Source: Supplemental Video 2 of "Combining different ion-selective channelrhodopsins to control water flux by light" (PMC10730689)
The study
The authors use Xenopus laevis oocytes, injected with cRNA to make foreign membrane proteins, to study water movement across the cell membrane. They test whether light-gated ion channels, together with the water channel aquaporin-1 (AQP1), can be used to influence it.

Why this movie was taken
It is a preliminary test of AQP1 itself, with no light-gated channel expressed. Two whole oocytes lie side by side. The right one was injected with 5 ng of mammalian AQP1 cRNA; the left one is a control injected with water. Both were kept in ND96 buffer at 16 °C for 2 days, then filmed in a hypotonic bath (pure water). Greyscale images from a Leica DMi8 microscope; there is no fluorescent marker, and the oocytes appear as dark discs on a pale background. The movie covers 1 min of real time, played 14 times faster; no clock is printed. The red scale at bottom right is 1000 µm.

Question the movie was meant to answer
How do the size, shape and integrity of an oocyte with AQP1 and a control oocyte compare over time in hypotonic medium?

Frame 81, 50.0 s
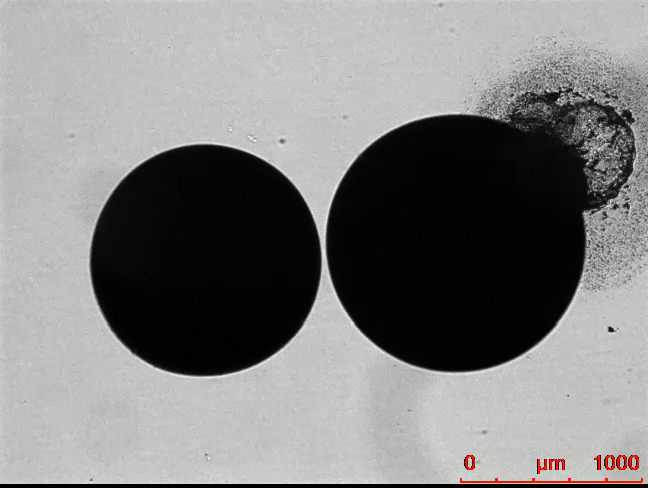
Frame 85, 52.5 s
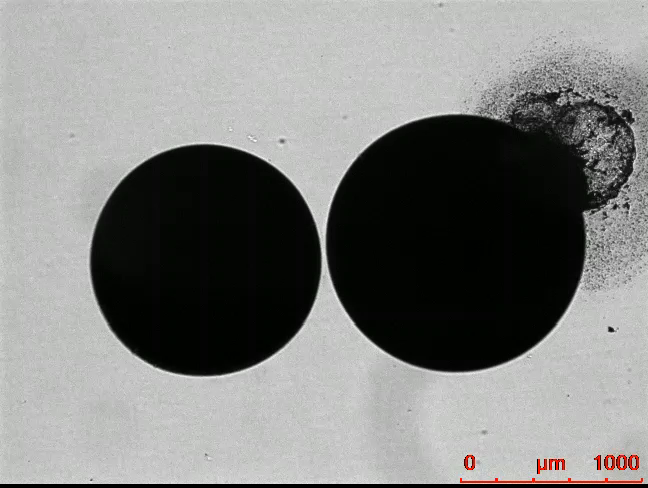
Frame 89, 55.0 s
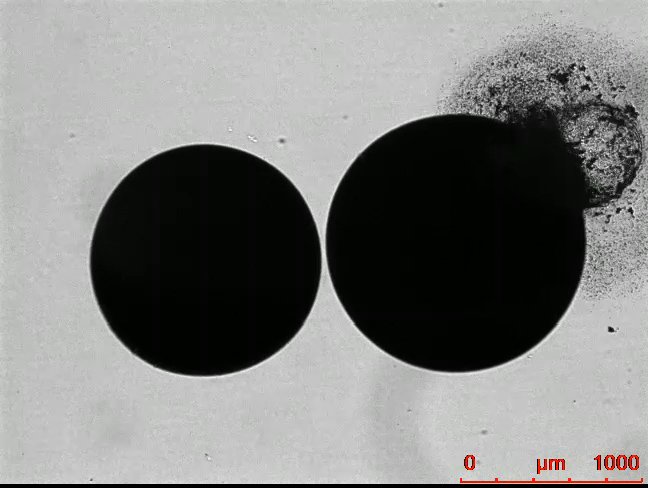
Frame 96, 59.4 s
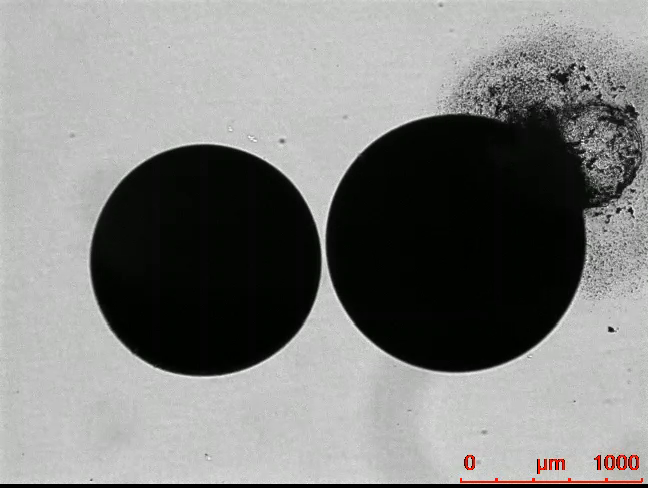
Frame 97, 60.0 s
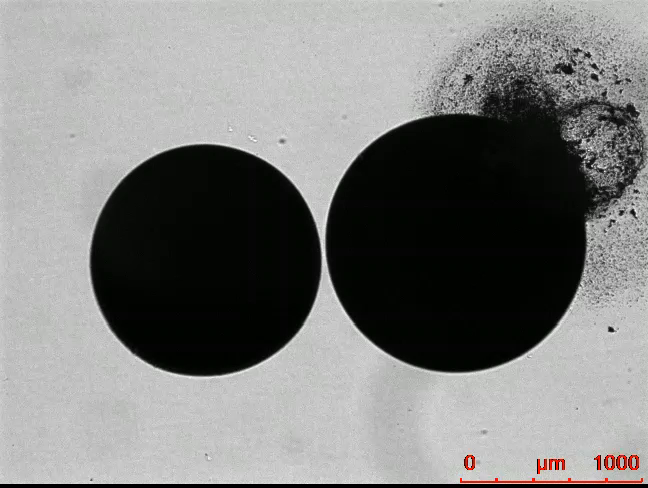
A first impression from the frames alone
A large, round, pale body with a dark, cracked rim comes out of the breach and keeps its shape while the lobe beside it breaks up: possibly the extruded nucleus (germinal vesicle). Seen: between 45 and 50 s a rounded body, roughly 0.5-0.6 mm across by eye, appears at the breach. It transmits light, unlike the opaque yolky cell, and has a sharp curved rim with dark clumps and internal dark lines. From 50 to 60 s it barely spreads, while the neighbouring lobe disperses into grains. Known: a full-grown Xenopus oocyte has a very large, clear, yolk-poor nucleus in the animal half, typically about 0.3-0.45 mm, with a strong envelope; isolated nuclei swell in dilute media. Inference: a nucleus swollen in water and coated with yolk or pigment would explain the translucency, the round shape and the persistence. The notes considered only cortex, membrane, vitelline envelope or cohesive yolk. The size is somewhat above normal and the granular texture argues for caution; a blister of vitelline envelope or a stretched, cracked sheet of pigmented cortex fits almost as well.

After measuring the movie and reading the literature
Round pale lobe from bursting frog egg cell
In the one filmed frog egg cell with added water channels that burst in pure water, a round see-through lobe about half a millimetre wide with a dark broken rim bulged from the hole and lasted through the last three images, but nothing in the movie can show whether it was the cell's nucleus or a blister covered by torn cell surface.

Untested first: no nuclear or envelope marker, no animal-pole mark and no second bursting oocyte exist in this material, so the identity of the lobe cannot be settled. All that follows is one lobe in one oocyte (1 of 1), seen in three distinct images.

In pure water the AQP1 oocyte swells from 1358 to 1421 um while the control hardly changes. A breach is visible by 25 s and leaks a granular cloud. Between 45 and 50 s the oocyte's fitted diameter falls by 18-20 um, in 5 of 5 fitting choices, and a larger mass lies outside, including the lobe.

The lobe is real. Its dark rim fits a circle of 540-543 um in 3 of 3 images. It is clear inside and darkest at the rim, like a shell. Its interior pattern matches from image to image (0.40, then 0.75), while the loose cloud does not (0.09, 0.07), and the neighbouring lobe breaks into grains. Two corrections apply: the file holds one new image per 5 s, so persistence is three snapshots; and the outer right edge moves outward, from about 549 to 663 um diameter-equivalent.

Is it the nucleus? A clear core in a cohesive round body suits an expelled germinal vesicle, which is translucent when isolated. Against this, the volume would be 2.5 times that of a 400 um nucleus, while the oocyte gained about 15% during filming. At 50 s two adjoining lobes share a broken dark outline, and dark clumps lay at the breach before the lobe. I therefore slightly prefer a hernia of diluted cytoplasm under cracked cell surface (about 50%, inferred) over a nucleus (about 27%).

One measurement went against my reading. I had taken the earlier, round, translucent outflow as a precedent, but it has no dark rim, brightens smoothly outward and keeps no pattern. It shows only that roundness and translucency are not specific to a nucleus. A uniform yolk plug is disfavoured by the radial profile, and a bare vitelline blister by its thin clear look in Video 1 and Fig. 5c.

The source paper reports the rupture; the passages read do not mention the lobe. Fig. 3c shows coarse protrusions. Fig. S1b could not be displayed. The nearest outside result is blebs and ruptures in hypotonic CHO cells. What remains is an unexplained detail of ordinary osmotic lysis, of low interest.

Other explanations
(a) Extruded germinal vesicle, swollen and coated with yolk or pigment: about 27%. FOR: the shell-like profile with a clear core, cohesion over three images, emergence after the first outflow, translucency of isolated GVs, outer lines that could be a lifting envelope. AGAINST: a 543 um sphere has 2.5 times the volume of a 400 um nucleus, while the oocyte's volume rose only about 15% during filming (1.311 to 1.502 mm3; earlier swelling unknown); the dark rim stays at 540-543 um over 10 s in water although the outer edge grows; granular, veined interior; twin lobes. A coated nucleus and a skinned hernia give the same radial profile, so that test does not separate them. (b) Vitelline envelope blister without cell surface: about 8%. AGAINST: the lifted envelope is a thin clear line in Video 1 and Fig. 5c. (c) Cohesive yolk plug without a skin: about 8%. AGAINST: a uniform plug should be darkest at its centre; the lobe is darkest at its rim. (d) Other or mixed: about 6%. (e) Display or compression artefact: about 1%; a matching pattern recurs in three separate images.

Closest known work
Nearest, PMC10730689 (opened): the same rupture in the same movie; the passages read do not describe the lobe. PMC7750460 (opened at passages): CHO cells in very dilute medium or distilled water form merging blebs and near-spherical "cell-vesicles" that slowly rupture and leak; the same class of osmotic blebbing and rupture, but in far smaller cells without a vitelline envelope, and before rather than through a breach. PMC2877800 (opened): 1.2 mm oocyte, 400 um nucleus, isolated GV translucent; nucleus removed by hand, no bursting. PMC5936062 (opened at passages): AQPs in bullfrog oocytes; lysis mentioned for collagenase only. PMC11121189 and PMC12071386 (abstracts only): overactivated Xenopus eggs, a different trigger. Left as new: only the description of one dark-rimmed persistent lobe in one burst oocyte; no search result (10 searches) described it.

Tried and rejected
Size alone as identity test: the fit is precise, but the nucleus's swelling history is unknown. Radial profile: rejects a uniform yolk plug, does not separate coated nucleus from skinned hernia, and goes against treating the first outflow as a full precedent. Stretched display to look for a nucleus left inside: only a slightly brighter zone and compression blocks, not interpretable. Static-speck control for correlation gave only 0.19-0.32 because the box was mostly featureless, so it is not used. Clump-box correlation (0.36-0.66) may include the oocyte edge, so clump continuity rests on viewing only. Outer-edge angles at top and bottom are contaminated by debris (jumps to 734 um). Total cloud area is clipped by the frame edge. Fig. S1b could not be displayed.

